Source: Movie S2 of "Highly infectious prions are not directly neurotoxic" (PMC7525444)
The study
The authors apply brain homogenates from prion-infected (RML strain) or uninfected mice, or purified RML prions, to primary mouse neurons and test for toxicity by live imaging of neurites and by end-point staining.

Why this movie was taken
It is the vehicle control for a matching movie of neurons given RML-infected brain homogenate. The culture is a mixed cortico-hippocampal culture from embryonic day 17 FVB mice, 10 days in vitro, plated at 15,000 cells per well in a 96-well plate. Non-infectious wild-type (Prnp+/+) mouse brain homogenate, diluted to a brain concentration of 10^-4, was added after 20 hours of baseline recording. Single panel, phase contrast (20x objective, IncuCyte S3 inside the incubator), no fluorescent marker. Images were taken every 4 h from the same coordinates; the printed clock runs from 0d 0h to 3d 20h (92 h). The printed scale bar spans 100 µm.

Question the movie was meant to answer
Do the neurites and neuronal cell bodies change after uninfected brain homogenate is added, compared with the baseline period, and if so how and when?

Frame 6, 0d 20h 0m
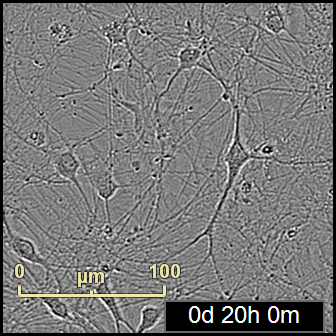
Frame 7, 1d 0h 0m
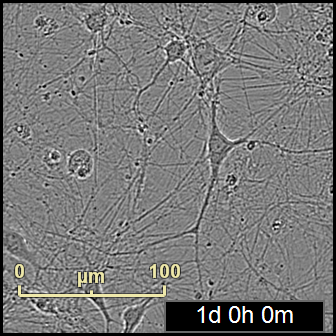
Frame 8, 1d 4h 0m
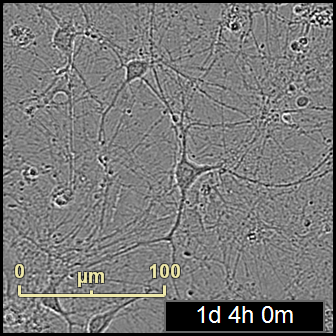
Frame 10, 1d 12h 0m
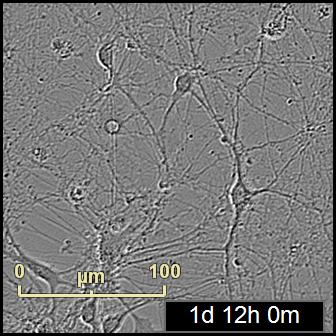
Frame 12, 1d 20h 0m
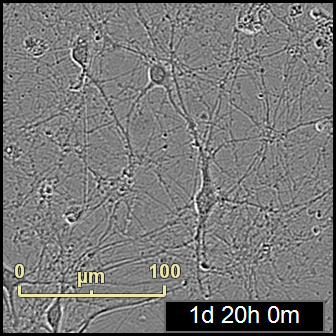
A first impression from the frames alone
A mature neuron slides along its own axis: the fork side shortens while the opposite side lengthens. Seen: soma-to-fork distance falls from about 60 µm (1d 0h) to about 28 µm (1d 20h). Rough contact-sheet estimates put the distance to the central upper soma at about 66-76 µm during baseline, about 81 µm at 1d 4h, and about 85-92 µm from 1d 8h on. The link upward stays continuous and looks straighter and stouter later. Both sides therefore change together, which fits the soma moving through its own arbor better than simple shrinkage of one process. Field drift cannot change distances between cells. Inference: the soma may be pulled toward the fork, released on the other side, or translocate actively after the migratory stage. Much of the shift falls in the first 8-12 h after addition, close to the loss of the left cells, but one field cannot link them causally.

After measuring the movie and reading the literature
A settled neuron's cell body shifts along its branches
In a control dish, the cell body of one branched neuron moved about 16 micrometres towards a fork in its own branch within one 4-hour gap; cell bodies also shift in two of five other dishes, in part before anything was added, so this looks like ordinary cell-body movement of unknown cause rather than an effect of the added brain extract.

The causal tests are missing: there is no cut, label, finer sampling or untouched well, so this report describes movement and does not establish why it happened. It rests on one neuron, with hand-read positions, because automatic tracking failed on the soma.

The movement itself is real. The field drifts by tens of pixels per frame, so I aligned frames on a granular corpse and checked two other debris particles, which hold their places to 1-2 px in almost all usable frames; one reads 4 px off at f10. In that frame the cell body keeps its axial position through baseline, then steps about 16 µm downward between 1d 0h and 1d 4h while the fork below moves under 2 µm. By 1d 20h it has moved about 24 µm and the fork about 8 µm back towards it. Soma-to-fork distance falls from 60 to 27 µm, each ±4 µm. Distance to the upper neuron rises from 64-76 to 82-93 µm and stays at 83-88 µm. The upper soma also moves, partly sideways, and contributes some of that gain.

The first reader's 60 µm is a peak: the branch was 42 µm at 4-12 h and lengthened before addition. It later recovers to 39 µm. The lasting change is the greater spacing from the upper neuron.

Soma shifts of similar size occur in 2 of 5 other movies. In S5 a pair closes from 64 to 25 µm in the first 8 h, before addition. In S4 one cell moves about 27 µm in the last baseline interval, though relative to a single untested corpse, and with a partial return in the next frame. These cells were chosen because they moved. The paired shorten-and-lengthen pattern was not measured in them. Large cells in S3 and S6 look stable by eye; S1 is not testable.

Against my reading, the S2 soma was quiet in baseline and stepped 4-8 h after addition, and two S4 somata separate from 81 to 106 µm in the same window before closing to 91 µm. A contribution from handling therefore remains possible, at about 15%.

The best reading is ordinary soma displacement among anchored processes. The nearest opened paper, PMC11790904, shows extension followed by translocation in migrating interneurons; what is left as new is one similar-looking step in an older network. A later re-lengthening without another step counts against a regular cycle.

In the source paper I opened Figs. 1 and 4 and the supplement text and read keyword passages. None concerns soma position; Figs. 2, 3 and 5 were seen as captions only. Literature searches found no direct report, which is weak evidence.

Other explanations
1. Triggered by the homogenate or by the handling at addition, about 15%. For: the S2 step comes 4-8 h after addition; in S4 (different additive) the left-right soma distance rises from 81 to 106 µm between 20 h and 1d 4h, then falls to 91 µm by 1d 16h; and the S2 soma itself was quiet in baseline. Against: baseline movements in S4 and S5; the S2 fork was already moving before addition; S3 and S6 look stable across addition by eye. No medium-only or untouched movie exists, so this cannot be settled.

2. Movement of underlying cells, or loss of left-hand neighbours shifting the local network, about 10%. For: bead and central soma move partly the same way; left cells are lost at f6-f8. Against: debris about 20 px from the soma does not move and the fork hardly moves in the main step. Debris fixed to the plate does not rule out pulling by living cells.

3. Wrong fork followed after 1d 12h, about 5%. It could affect the f11-f12 values; the f7-f8 step is unaffected.

4. Drift, focus or display artefact, under 1%: within-frame distances change while debris does not move.

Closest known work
Nearest opened: PMC11790904 (by keyword). In migrating olfactory interneurons, leading-process extension raises membrane tension, then calcium entry and actomyosin drive soma translocation. Same: a process lengthens, then the soma moves towards it. Different: young migrating interneurons with a leading process, with tension and calcium measured; here one multipolar cell in a network, nothing measured but position. Left as new: only the description of one such step in a 10-12 day mouse neuron culture.
PMC4338060 (by keyword): dissociated hippocampal neurons; principal dendrite not settled until about day 10. Same: arbor still remodelling in the second week. Different: passages read do not report whole-soma displacement.
PMC11536041 (by keyword): dendritic axon origin from early collaterals. Different: no soma sliding in the passages read.
PMC7490296 (abstract opening only): review of forces that drive neuronal migration steps.
PMC3310070 (abstract opening only): shape constraints and axonal polarity.
That cultured neurons shift position and are under neurite tension is general knowledge, not tested with an opened paper.

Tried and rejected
Automatic template tracking of soma, bead and central soma: low scores and visible jumps, not used. First tracking script returned no output and was replaced. Corpse alignment failed at f15-f16 (0.31, 0.17), so later frames use within-frame distances only. In S5 the '8'-shaped debris sits on a process and was not trusted as plate-fixed. S3 and S6 were judged by eye on gridded frames, not tracked. Literature searches returned no direct report in mature cultures; the search only matches titles and abstracts.

